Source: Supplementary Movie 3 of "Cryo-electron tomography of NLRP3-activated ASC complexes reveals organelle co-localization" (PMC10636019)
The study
The authors use light microscopy and cryo-electron tomography to study the NLRP3 inflammasome, an innate immune signalling complex, in immortalized mouse bone-marrow-derived macrophages. ASC is the adaptor protein of this complex and caspase-1 its protease.

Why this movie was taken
To follow a fluorescent ceramide dye, BODIPY TR ceramide, which selectively accumulates in the Golgi, alongside inflammasome markers. Live cells were primed with LPS, labelled with the dye, then stimulated with nigericin, which activates NLRP3. Left panel: cells overexpressing ASC-mCerulean (apparently cyan) with the ceramide dye (apparently red). Right panel: wild-type cells with FAM-FLICA, a label for active caspase-1 that is supplied in the medium (apparently green), and the ceramide dye (apparently magenta). Colours are inferred from the frames and text, not from a printed key. Confocal imaging at 37 °C. Recording begins about 1–3 min after nigericin; the frame interval is not given and no clock is printed. Scale bars 10 µm.

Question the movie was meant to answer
How are the ceramide dye and each inflammasome marker distributed in the cells after nigericin, and how do their positions compare over time?

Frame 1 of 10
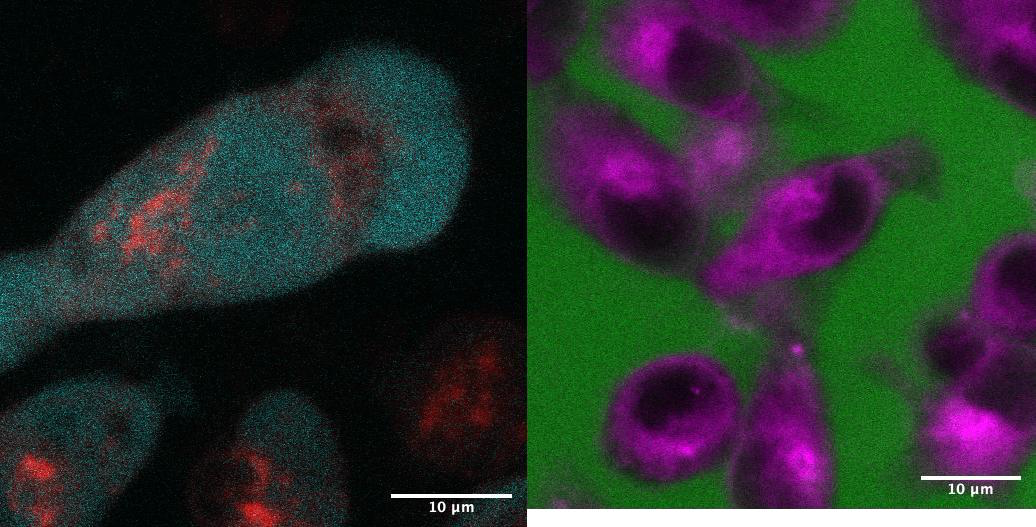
These LPS-primed macrophages have the parts of the NLRP3 inflammasome in place, but no assembled complex is visible yet. Priming is known to raise NLRP3 and pro-IL-1β. Nigericin, a K+/H+ ionophore, then lets K+ leave the cell and disturbs Golgi and endosomal membranes. Active NLRP3 nucleates ASC, which typically condenses into one speck per cell and recruits caspase-1, leading to cytokine maturation, gasdermin D pores and pyroptosis. The experiment asks where the ASC and active caspase-1 signals arise relative to ceramide-rich Golgi membrane.

In the ASC-mCerulean cells, ASC is still dispersed through the cell body, probably including the nucleus, with no speck. One neighbour has ceramide but almost no ASC signal, so expression varies. Ceramide marks irregular clusters, probably Golgi, in the large cell and compact patches in its neighbours.

In the wild-type cells, ceramide is brightest in a patch beside each dark, unlabelled nucleus, as expected for Golgi, with weaker labelling across other membranes. FLICA fills the medium while the cells stay dark to it, without a distinct focus, so there is no sign of concentrated active caspase-1. The low signal inside also suggests that their plasma membranes still limit dye entry. Paler cell areas are probably out of focus, overlapping with medium signal.

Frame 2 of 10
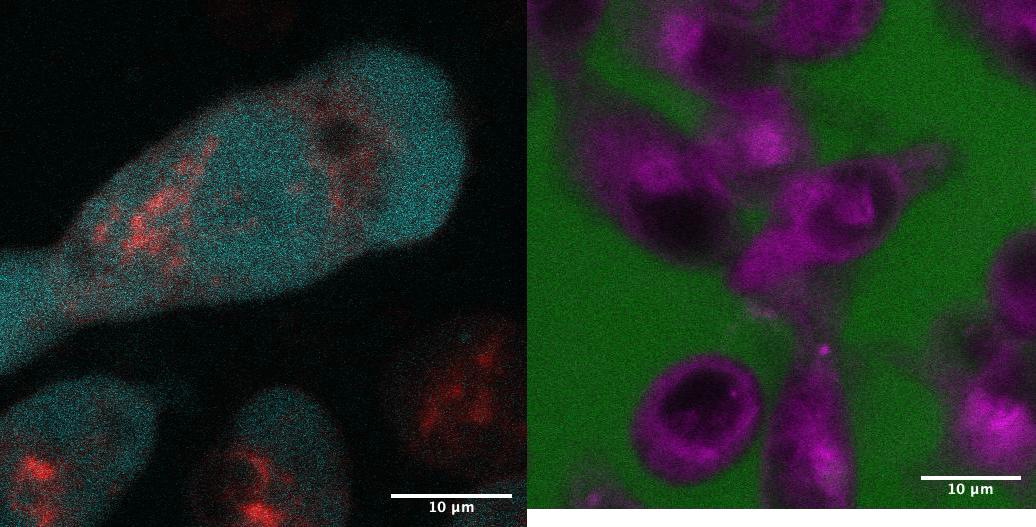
The macrophages are still in the lag before visible inflammasome assembly. In the large ASC-expressing cell, ASC-mCerulean stays dispersed with no speck, and the ceramide-rich clusters keep almost the same arrangement. Nigericin is probably already lowering cell K+ and disturbing endosomal and Golgi membranes, but neither marker reports those steps directly, and the Golgi has not visibly broken up at this resolution.

The wild-type cells also remain dark to FLICA inside, with no focus of active caspase-1, so their plasma membranes still appear to limit dye entry. Their ceramide patches look softer and dimmer, and one central cell now shows ceramide within its nuclear outline. Because the whole group has shifted together and its outlines have changed, this is more likely a different optical plane, perhaps through Golgi lying over or indenting the nucleus, than Golgi dispersal. The small ceramide spot at the tip of the lower cell was present before and has no matching FLICA focus, so it is probably a vesicle or membrane fragment.

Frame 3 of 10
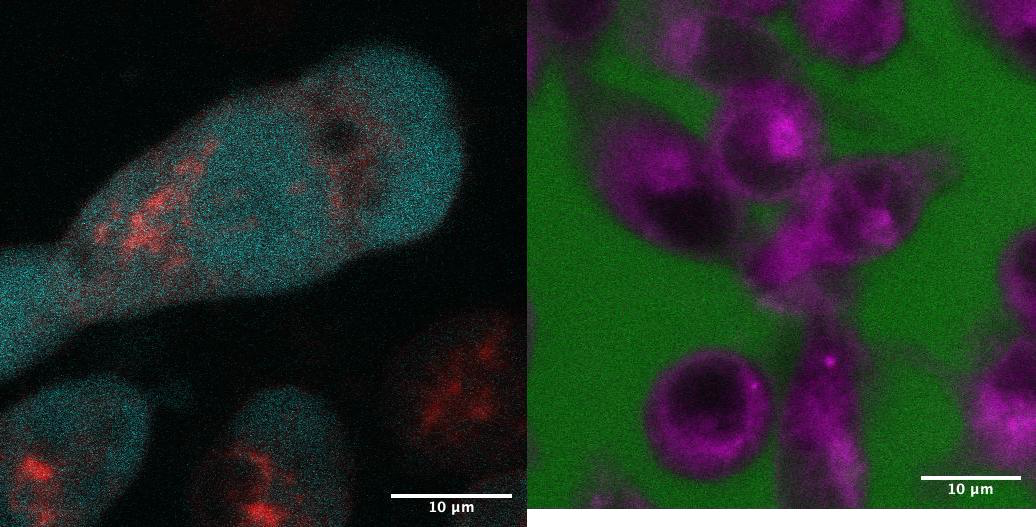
The macrophages remain in the lag before inflammasome assembly. In the large cell, ASC-mCerulean is still spread through the cytoplasm and the rounded area that is probably the nucleus. Condensing ASC would be expected to drain this soluble pool into one bright speck, so ASC probably hasn't yet nucleated on a large scale, although small seeds could escape detection. The ceramide-rich clusters hold their arrangement, with no visible Golgi breakup.

In the wild-type group, the upper central cell now shows a round outline and a compact ceramide patch beside its dark nucleus. This recovery supports the earlier reading that the softer patches reflected focus rather than Golgi dispersal, though some cell rounding is possible. The neighbour's ceramide patch now lies toward one side of its nuclear outline, again consistent with a different plane. The ceramide spot in the lower cell now lies within the cell body, favouring a vesicle over a detached fragment. FLICA remains excluded and forms no focus, even at that spot.

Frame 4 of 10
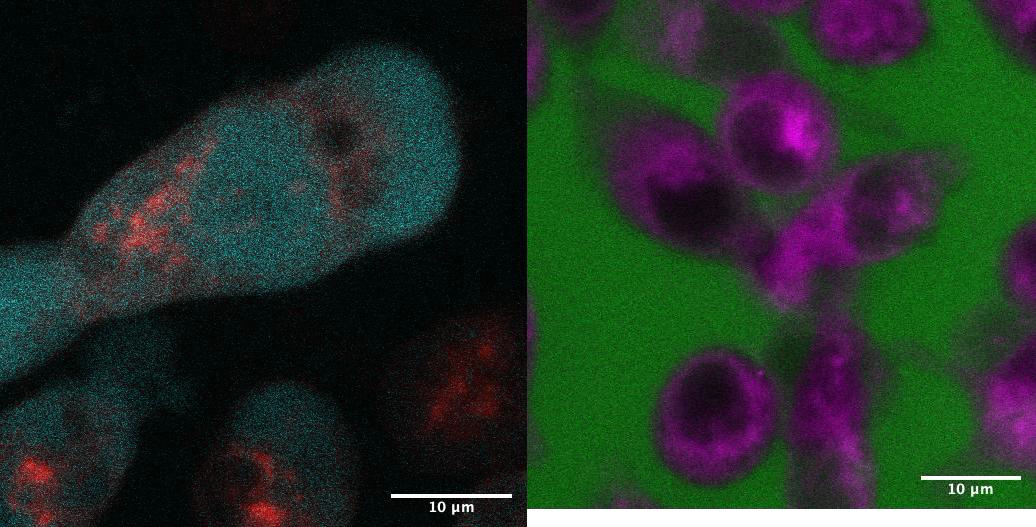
The macrophages still show no visible inflammasome assembly, although their surfaces and internal membranes are moving. In the large cell, ASC-mCerulean keeps its diffuse distribution and the ceramide-rich Golgi clusters their arrangement, so the soluble ASC pool has not visibly collapsed into a speck. Beside it, a faint ASC-containing extension from the lower-left neighbour has become broader. This is probably a thin membrane ruffle or protrusion spreading, or coming into focus. Its even signal argues against local ASC condensation.

In the wild-type group, the upper central cell has a sharper round outline and a brighter, compact ceramide patch against its nucleus. Its Golgi therefore remains gathered at this resolution, though focus probably explains much of the brightening. The elongated lower cell has lost its bright ceramide spot from view, as expected if a mobile vesicle left the optical plane. FLICA remains largely excluded from cells and forms no focus, giving no sign of concentrated active caspase-1 or lytic dye entry.

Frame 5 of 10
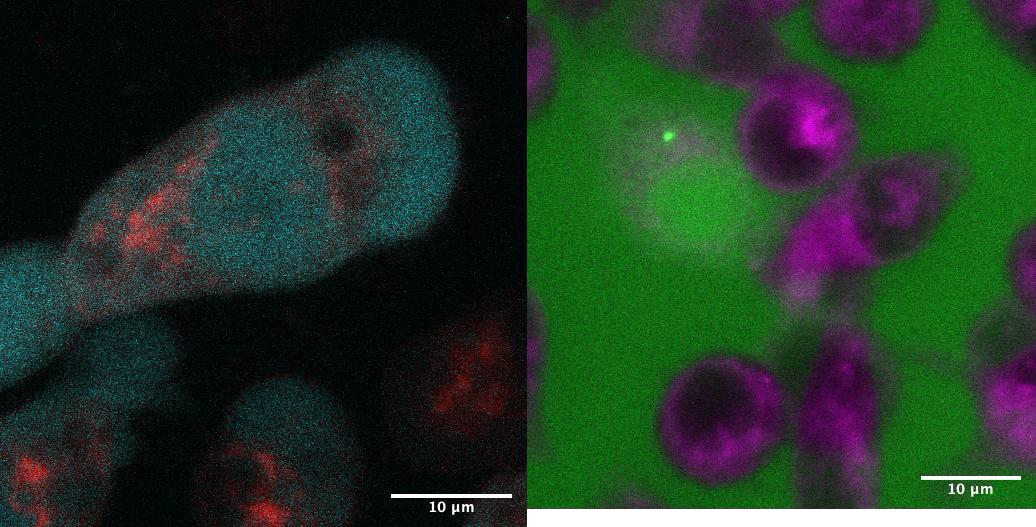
One wild-type macrophage has now gone through inflammasome activation and lost its plasma-membrane barrier. FLICA has flooded the cell to the left of the round one and marks a single focus about 1 µm wide, as expected for active caspase-1 gathered on an ASC speck. The focus lies in the cytoplasm, a few micrometres from the nucleus. Dye entry fits gasdermin D pores followed by pyroptotic rupture. The nucleus is now brighter than the medium, so it probably binds FLICA nonspecifically, though diffused active caspase could contribute. Because intact cells largely exclude the dye, the speck may have formed earlier and become visible only on permeabilisation.

The cell's compact ceramide patch has loosened into a haze, probably as its membranes are disrupted, but little of the dye has gone: the haze is still brightest on the former Golgi side of the nucleus, and the focus lies about 2 µm beyond its peak. A small ceramide-channel spot coincides with the focus. It could be enclosed membrane, but spill-over from the saturated FLICA signal is at least as likely. Its neighbours keep their ceramide and exclude FLICA, so activation is asynchronous between cells.

ASC-mCerulean remains diffuse in the large cell; its lower-left neighbour's extension has rounded into a lobe, possibly a bleb.

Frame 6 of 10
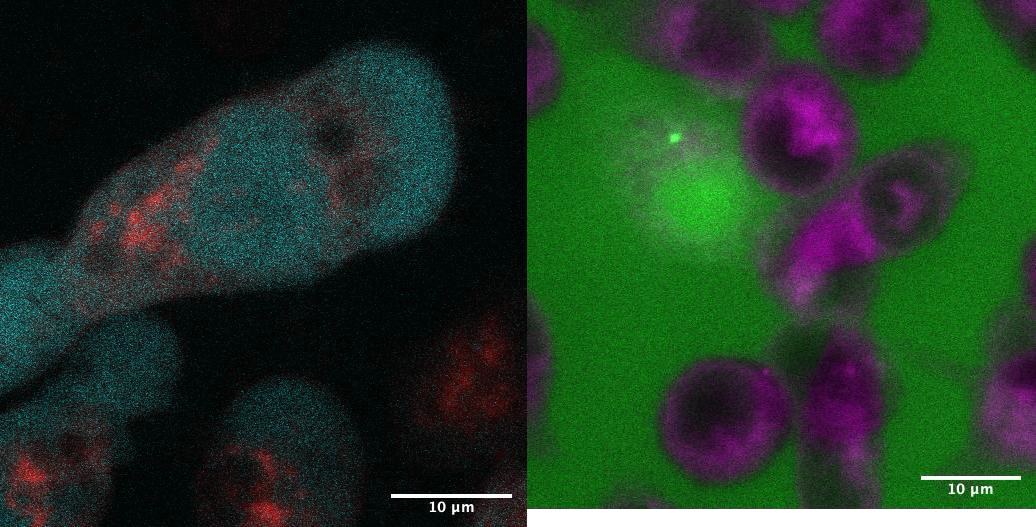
The ruptured wild-type macrophage keeps accumulating FLICA, while its caspase-1 focus outlasts the loss of the membrane barrier. The nucleus is now about 1.7 times as bright as the medium, and free dye alone could only equalise with it, so the dye is being retained, most likely by continued nonspecific binding. Nuclear brightening therefore probably reports time since permeabilisation better than caspase-1 activity. The focus stays single and compact in nearly the same place near the nucleus, as expected for a stable ASC-based assembly. The ceramide haze is beginning to fade but remains brightest beside the focus, and the small coincident ceramide-channel spot persists, still possibly FLICA spill-over.

Neighbouring cells still exclude FLICA and keep their ceramide. In the round cell, the ceramide patch is broader, spreading from about 14 to 23 µm², and less intense, which could be early Golgi loosening or a focus change.

In the large ASC-mCerulean cell, ASC remains diffuse. Its ceramide clusters look slightly more punctate, which hints at Golgi or endosomal vesiculation but is close to the noise. The neighbour's ASC-containing lobe persists without a speck.

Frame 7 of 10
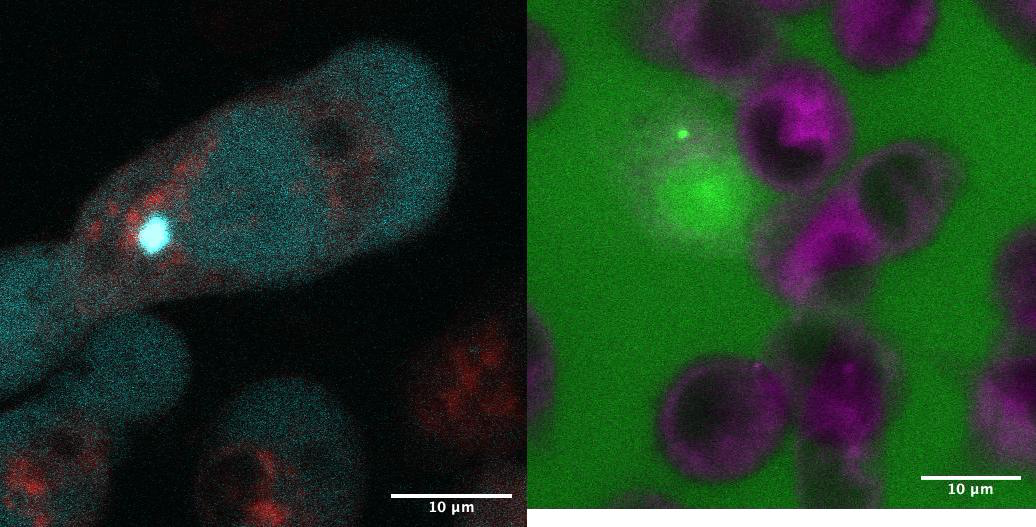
The large macrophage has now assembled its inflammasome scaffold: ASC-mCerulean has condensed into a single speck about 2.5–3 µm across. Between two sampled frames it went from no visible focus to a saturated one, as expected for nucleated, self-propagating ASC polymerisation. Overexpression and saturation probably enlarge it. The diffuse pool, steady until now, has begun to drain: it is down about 10% in the cytoplasm far from the speck but only about 4% in the probable nucleus, as expected if the speck feeds on cytoplasmic ASC first.

The speck sits beside the nucleus, where the ceramide-rich cluster was brightest. Ceramide spots now flank it, suggesting assembly amid Golgi or related membranes. Displacement is possible. The speck itself is also bright in the ceramide channel, but spill-over from such intense ASC-mCerulean could explain that, so ceramide within it cannot be judged. The cell keeps its outline, so assembly has occurred without visible lysis. The neighbour's lobe has rounded further, still without a speck.

In the ruptured wild-type cell, the caspase-1 focus persists and shifts along with the nucleus. The round cell's ceramide patch stays broad and is dimmer again, filling the hollow of the nucleus, so Golgi loosening there becomes more likely than a passing focus change.

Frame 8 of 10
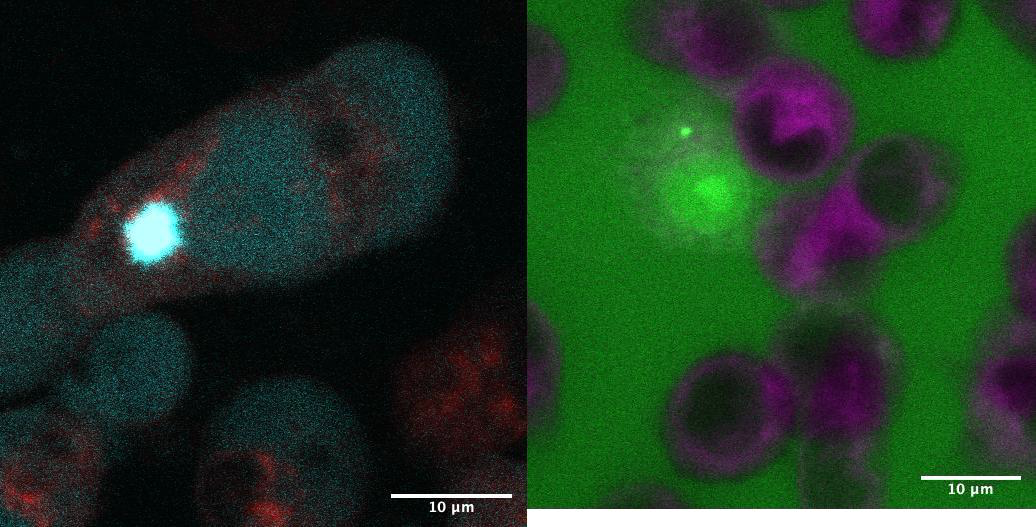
The large macrophage is still adding ASC to its single speck, which has grown from about 2.5–3 µm to roughly 5 µm across while staying beside the nucleus. Growth at one site, with no second speck, fits continued recruitment to the first nucleus; in other work, specks are built from ASC filaments formed through pyrin domains and crosslinked through CARDs (PMC4917984). Saturation and focus exaggerate the width, but the soluble pool shows that the gain is real: far cytoplasmic ASC-mCerulean has fallen about 40% since before the speck, the probable nucleus only about 13%. The speckless cell below keeps its ASC signal, so bleaching cannot explain the loss. The ASC-rich region joining the cell's narrow end drains in step, so it is probably continuous with this cell.

The growing speck now covers the place where the nearest ceramide spots lay, while others remain along its upper edge. Those membranes may be pushed aside, enclosed or masked. The cell outline remains intact, and the neighbour's rounded lobe still lacks a speck. In the ASC-poor neighbour, distinct ceramide ribbons have blurred into a more even pattern, consistent with Golgi dispersal or a focus change.

In the ruptured wild-type cell, the caspase-1 focus persists without comparable growth. FLICA is concentrating in part of the nucleus, perhaps a nucleolus or condensed chromatin. Neighbours still exclude it.

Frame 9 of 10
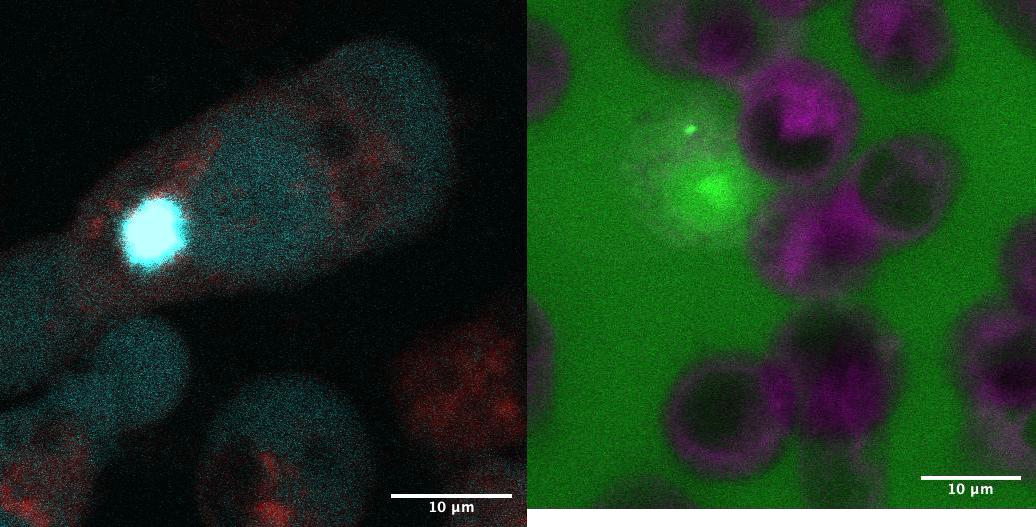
The large macrophage is still enlarging its single ASC speck, but more slowly: it has gone from about 5 to 5.5–6 µm across, a much smaller step than the previous one. This fits rapid early recruitment that slows as soluble ASC becomes limiting, although saturation hides how much protein is still being packed inside. The diffuse ASC-mCerulean looks weaker in the cytoplasm, leaving the probable nucleus more distinct. Cytoplasmic ASC may be drawn in first, with the nuclear pool lagging. Ceramide spots still border the speck above and to its outer side, so nearby membranes persist, but whether they run through it remains unresolved. The cell outline is still intact.

The lower-left neighbour's lobe now shows a broad neck joining it to the cell body, supporting an attached protrusion or bleb; it still lacks a speck.

In the ruptured wild-type cell, the caspase-1 focus stays compact and moves slightly with the nucleus, suggesting that it remains held in the cell remnant. Neighbours still exclude FLICA, and their modest ceramide rearrangements could reflect movement or focus.

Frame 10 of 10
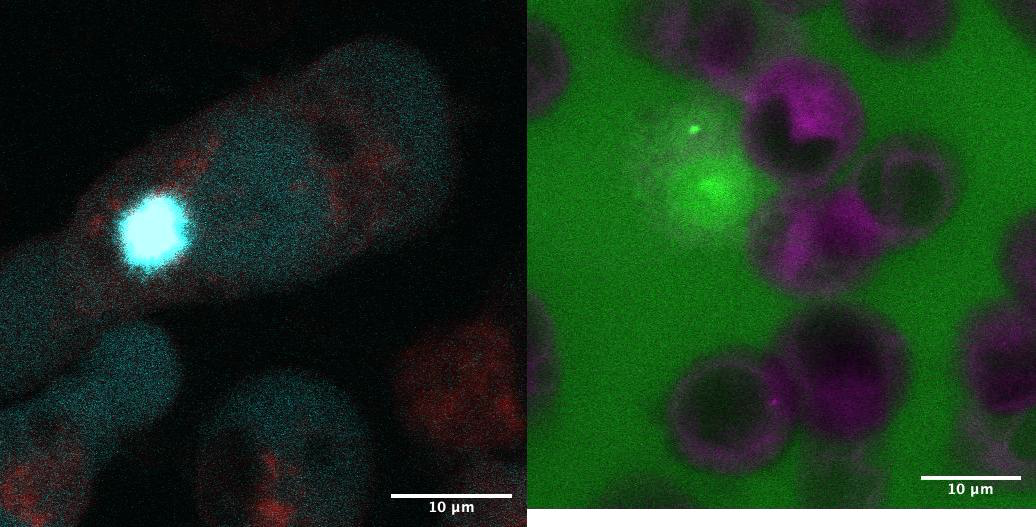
The ASC speck is still enlarging, but more slowly again: it is now about 6 µm across, only about 0.4 µm wider, yet its cross-section has grown by roughly 14%. Rapid growth followed by smaller and smaller steps fits ASC recruitment slowing as available soluble protein falls. The nuclear pool now gives up ASC fastest: the probable nucleus has its largest drop so far and is down about a third since before the speck, while far cytoplasmic ASC-mCerulean is down about 60%. Nuclear ASC probably drains through the depleted cytoplasm. Soluble protein remains in both, so the pool is not exhausted. Ceramide spots still border the speck, and the cell remains visibly intact, so assembly has preceded any lysis here.

The neighbour's lobe now joins its cell body through a wider neck, consistent with a retracting bleb or reshaping protrusion, and still has no speck.

In the ruptured wild-type cell, the compact caspase-1 focus persists and nuclear FLICA has stopped rising, as expected when binding saturates. The ceramide haze has faded to about half its level at permeabilisation. The round neighbour retains ceramide in the hollow of its indented nucleus, though more broadly spread than at first; it and nearby cells still exclude FLICA, so activation remains asynchronous.

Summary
Nigericin, a K+/H+ ionophore, is known to trigger NLRP3, which nucleates ASC; ASC polymerises and gathers caspase-1, leading to gasdermin D pores and lysis. No clock is printed, so times are frame numbers, starting about 1–3 min after nigericin.

Through frame 4, ASC stayed diffuse and no FLICA focus appeared. By frame 5, one wild-type macrophage had taken up FLICA and shown one caspase-1 focus about 1 µm wide, while its ceramide patch loosened into a haze that faded by about half by frame 10. The focus persisted, and nuclear FLICA rose to a plateau by frames 8–9. The neighbours kept ceramide and largely excluded FLICA, so activation was asynchronous.

In the large ASC-mCerulean cell, one speck appeared between frames 6 and 7, grew from about 2.5–3 to 5 µm by frame 8, then more slowly to about 6 µm by frame 10, without fully stopping. Soluble ASC, steady before the speck, fell by about 60% in the far cytoplasm and a third in the probable nucleus by frame 10. A speckless neighbour barely dimmed, so recruitment, not bleaching, explains most of the loss. The cell stayed visibly intact. Overexpression and saturation probably inflate the speck's size.

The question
Partly answered. Before assembly, ceramide lay in perinuclear, probably Golgi, clusters while ASC was diffuse (frames 1–6). The ASC speck then formed where the brightest cluster had been and remained bordered by ceramide spots (frames 7–10). This supports assembly beside or among Golgi-related membranes. The speck is also bright in the ceramide channel, but spill-over from saturated ASC-mCerulean could explain that.

The caspase-1 focus lay on the side of the nucleus where that cell's ceramide patch had been, about 2 µm beyond the peak of the remaining ceramide (frames 4–5). A small ceramide-channel spot coincides with it, again possibly spill-over. Its membrane contacts before permeabilisation are unknown. Each marker gives one event, in separate cells, so ASC and caspase-1 cannot be ordered.

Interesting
First, several wild-type macrophages lose their elongated shapes and look round by frame 10 while still largely excluding FLICA. Ion imbalance or cytoskeletal retraction could act before lysis. Confidence is moderate, because a slow focus shift into rounder cell profiles could contribute. Image actin and volume through the full depth, in NLRP3- and gasdermin D-deficient cells, with high K+ medium.

Second, ceramide spreads in cells without a visible speck or lysis: ribbons in the ASC-poor neighbour blur at frames 7–8, and the round wild-type cell's patch widens from about 14 to 32 µm² between frames 5 and 8. Nigericin is known to disperse the trans-Golgi network upstream of ASC (PMC9402428). Yet ceramide ribbons in the speck-forming cell keep their contrast as they dim, so visible dispersal may not be needed. Confidence is moderate, given focus and bleaching. Use Golgi protein markers, z-stacks and vehicle controls.

Third, nuclear ASC drains later than cytoplasmic ASC and is still falling fast at frame 10. Slow passage out of the nucleus may limit the last phase of speck growth. Confidence is fairly high in the lag, but not in its cause. Photoconvert nuclear ASC and follow it into the speck, or block nuclear export.

Some intact cells brighten slightly in FLICA, but where one overlaps a neighbour the signal stays dark, so out-of-focus medium is likelier than dye uptake.

